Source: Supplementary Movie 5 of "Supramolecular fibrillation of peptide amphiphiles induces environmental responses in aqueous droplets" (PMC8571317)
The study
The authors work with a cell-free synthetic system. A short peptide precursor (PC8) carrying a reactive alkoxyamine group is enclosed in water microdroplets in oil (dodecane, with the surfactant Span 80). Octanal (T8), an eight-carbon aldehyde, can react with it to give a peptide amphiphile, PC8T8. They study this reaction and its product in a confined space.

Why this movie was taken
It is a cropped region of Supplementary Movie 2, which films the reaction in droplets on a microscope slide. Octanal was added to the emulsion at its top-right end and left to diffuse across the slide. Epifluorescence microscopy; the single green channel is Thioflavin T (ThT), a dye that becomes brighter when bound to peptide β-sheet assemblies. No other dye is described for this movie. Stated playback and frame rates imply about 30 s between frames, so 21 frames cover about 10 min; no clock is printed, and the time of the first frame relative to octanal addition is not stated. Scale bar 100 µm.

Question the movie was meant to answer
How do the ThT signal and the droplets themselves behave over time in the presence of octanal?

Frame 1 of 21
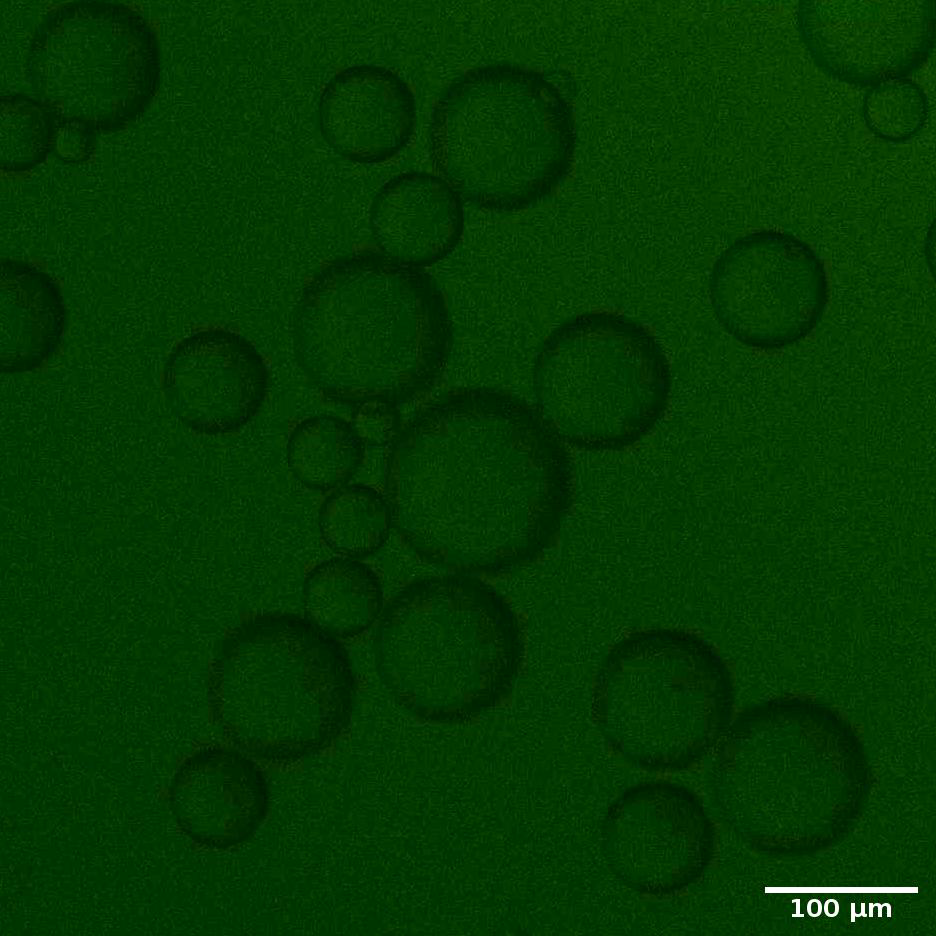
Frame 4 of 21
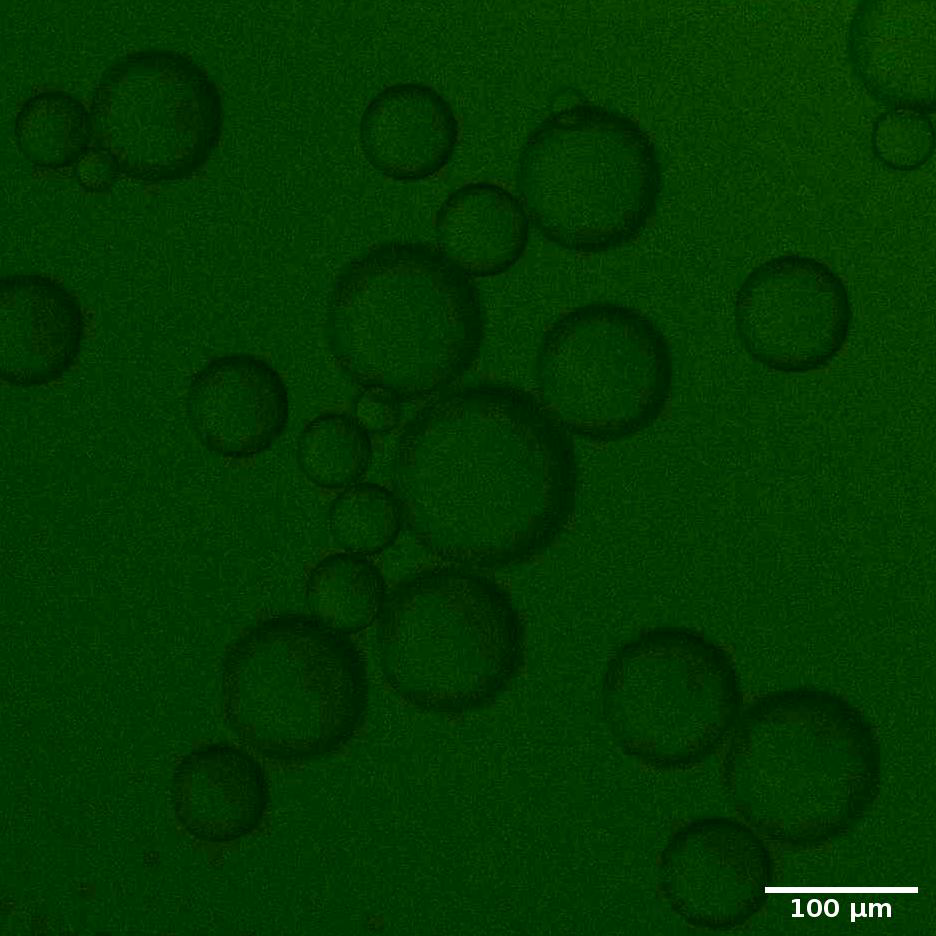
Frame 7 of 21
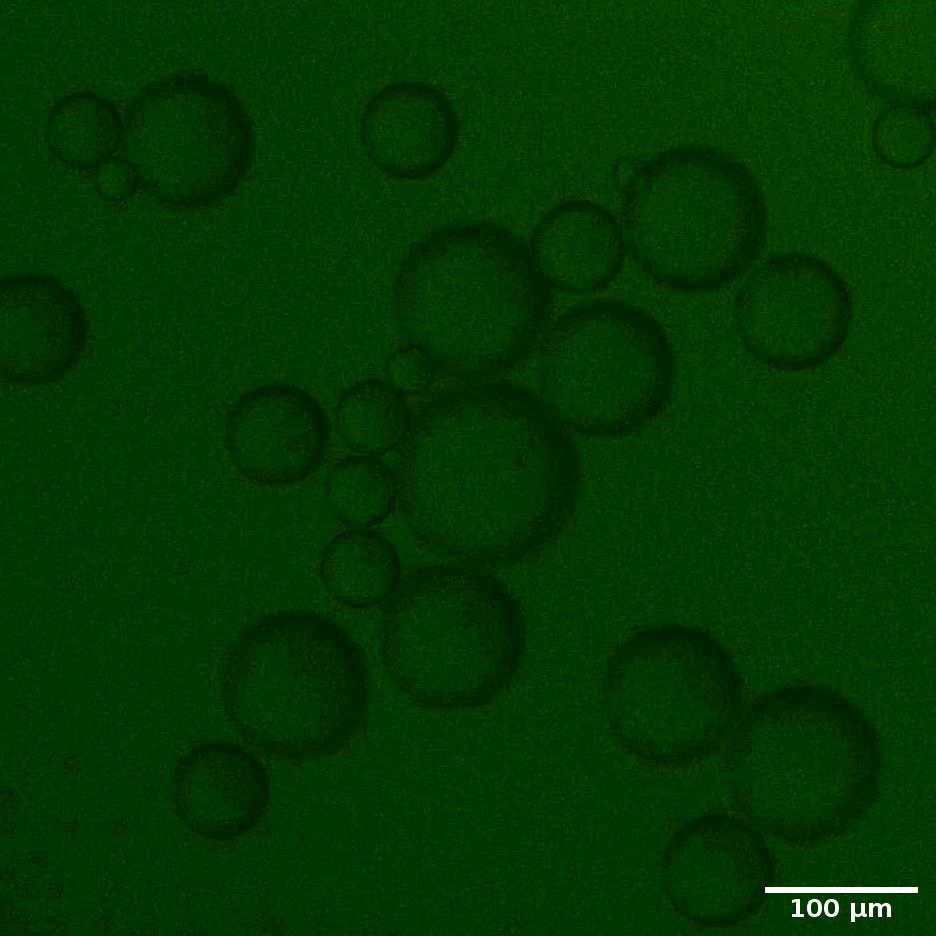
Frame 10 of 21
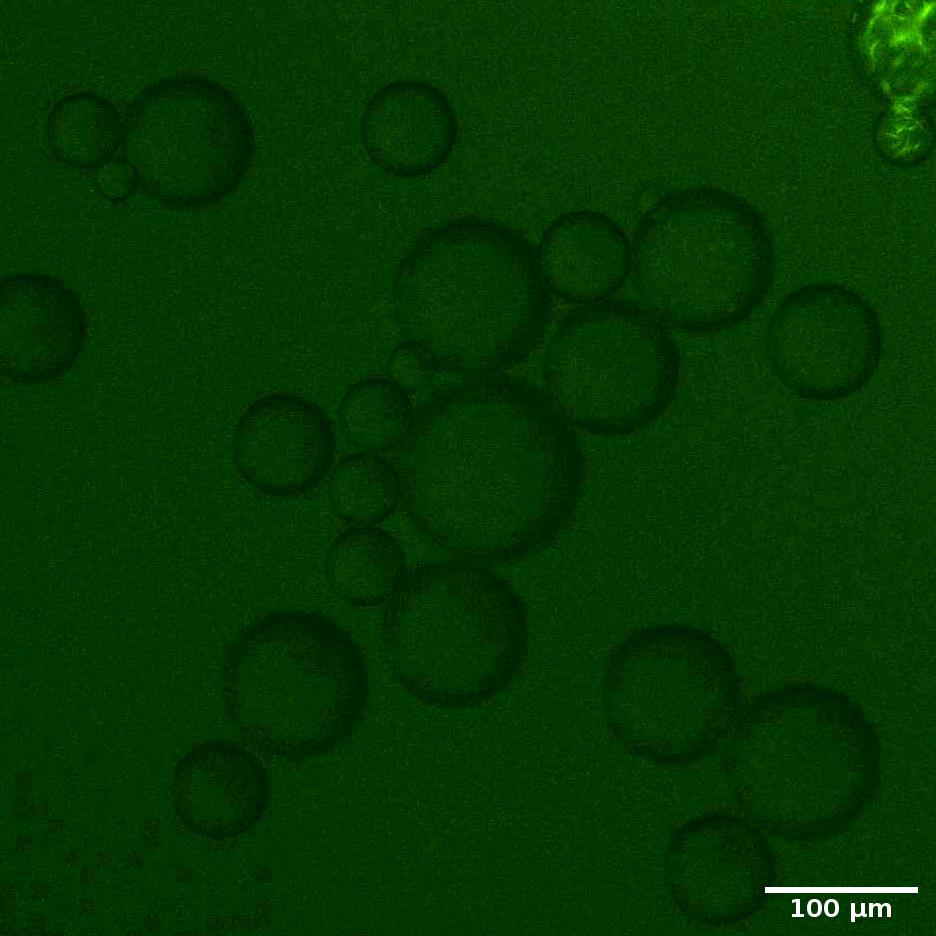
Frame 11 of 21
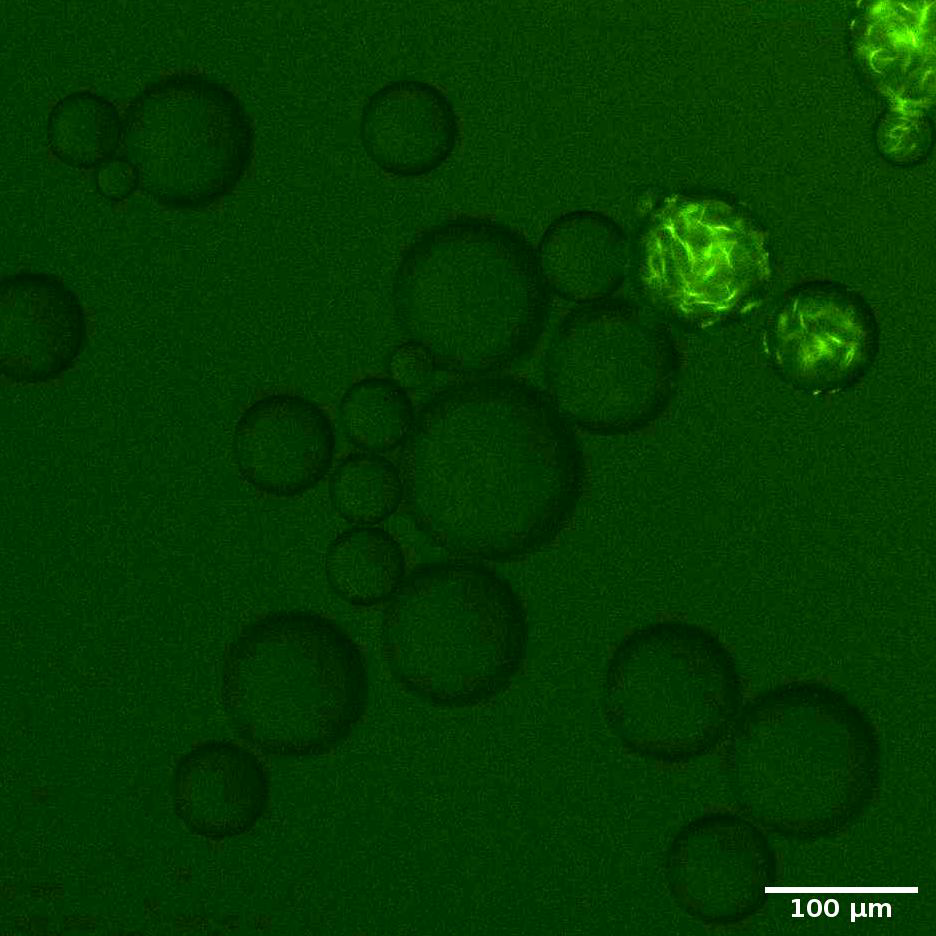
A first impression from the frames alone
Fusion is confined to a short window around arrival of the reaction front, although the same contacts were stable for minutes before. Seen: the central droplet touches its upper-right and lower neighbours for minutes without fusing. No clear fusion occurs up to frame 11. Apparent fusions then cluster in frames 11-17 and none is seen in frames 17-21. The upper-left pair merges between frames 11 and 12 while still ThT-dark, and the merged droplet fills with fibres by the next frame. Known: a reactive or amphiphilic molecule can displace surfactant or change film stability. Inference: octanal or unassembled PC8T8 may briefly weaken the Span 80 film just before or around fibre onset, so coalescence could report an invisible stage of the reaction. Later arrest could reflect fibre coating or simply the loss of suitable contacts.

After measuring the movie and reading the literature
Droplets merge after fibres; one pair slightly before
In this crop water droplets began to merge only when the peptide reaction reached them, as the paper reports; one of about five mergers came just before any fibre glow could be detected, but there is no general short window, because in a sister movie with a cationic dye droplets still merged about eight minutes after the reaction arrived.

Two tests are missing. I could not get a reliable fusion rate per contact for the whole field, and no movie opened shows octanal on peptide-free droplets.

Water droplets loaded with a peptide precursor sit close together under oil while octanal spreads from one corner. In this crop no fusion is seen up to frame 11, about five between frames 11 and 17, and none afterwards. Some neighbours really were steady beforehand: four pairs kept constant gaps over frames 1-10, about 270 s. Of these, one fused, one probably did, and two never did although the front passed them. Other pairs drifted together only later.

Four of the five fusions involve a droplet already carrying fibres. The paper reports this as stochastic coalescence after fibrillation, driven by bundling at neighbouring cortices, and prints this sequence in Supplementary Fig. 8. The octanal-free movie shows no fusion.

The general short window fails. In Movie 6a, with rhodamine 6G, droplets take up dye from frame 8-9, yet large fusions occur at frames 19-26, up to about eight minutes later. With rhodamine B most contacts survive. The paper's size data show the same dye order, with only a 5.8% diameter increase without dye. A short window in the dye-free system alone is not excluded; the quiet period here is only four intervals.

One event goes beyond the text. The upper-left pair fused between frames 11 and 12: radii of 61.5 and 35.5 px predict 65.2, and 65.0 was measured. ThT inside was at baseline in frame 12 (-1.2) and +46 in frame 13, while the same measure detected first specks in the central droplet. So one of about five fusions preceded detectable fibres, by less than a minute.

What is seen is the order of events. The cause is untested. Octanal or unassembled product may weaken the surfactant film; the paper's surface-tension plot has no octanal, Span 80 or dodecane condition, and its non-fibrillating PC2 control still shows partial exchange, though exchange is not fusion. Against it, this is one event in the closest-spaced pair fitted, and crowded dark droplets ahead of the front in 6a show no evident fusion. Chance and undetected fibrils remain open.

Verdict: onset-linked fusion is published; the window is not general; one early fusion is a weak lead. Deciding test: octanal on droplets with ThT but no PC8, and with PC2, imaged every second.

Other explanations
1. Early film weakening by octanal, molecular PC8T8 or small aggregates. For: 1 ThT-dark fusion in the last interval before onset. Fig. 4d: a non-fibrillating control (PC2 + octanal) still gives a partial rise in enzyme-cascade signal, above no octanal, so some exchange without fibres exists; but H2O2 may cross the oil, and that is exchange, not fusion. Against: single event; in 6a many crowded dark droplets just ahead of the front show no evident fusion by eye, frames 5-10; rhodamine B contacts mostly survive octanal arrival (dye confound). About 0.2 as a contributor.
2. Chance fusion of a dark pair. For: n=1, and this pair was the closest of those fitted (gap 4-6 px). Against: no other dark fusion seen here or in 7b before onset. About 0.25 for that pair.
3. Sub-detection fibrils, or fibres made between frames: cannot be excluded at 30 s sampling; the merged droplet is at baseline in frame 12. About 0.25 for that pair.
4. Occlusion or focus: rejected, radius 65.0 against 65.2 px.
5. Universal window closed by fibre coating: rejected for 6a; possible as a local, dye-dependent arrest.
6. Late approach by drift: contributes for some pairs (central-A, A-S) but not for central-lower, steady for ten frames.

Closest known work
Nearest: PMC8571317 (source; passages, figures and supplement opened). Same reaction-triggered fusion, said to follow fibrillation. Left as new: only onset-aligned timing and one fusion before detectable ThT.
PMC6005886 (passages opened): transient, self-limiting coalescence on lowering surfactant in particle-stabilised oil-in-water emulsions. Same idea of a window and arrest; different chemistry, opposite phase, no reaction front.
PMC11736840 (abstract opening only): destabilisation with arrested coalescence as particles form in an oil-in-water emulsion.
PMC11322001, PMC12934255 (abstract openings only): peptide fibres in droplets; fusion not mentioned there.

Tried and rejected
Automatic circle detection for a rate per contact in Movie 2 (a check printed nothing): unreliable, dropped, replaced by seeded fits of 13 droplets in this crop, whose early-frame fits for A, S, B, E and the upper-left pair are poor. Occlusion: rejected by volume. Saturation, background shift, repeated frames: rejected. Movie 6b not opened (limit). Searches found no closer case; coverage is open titles and abstracts only.

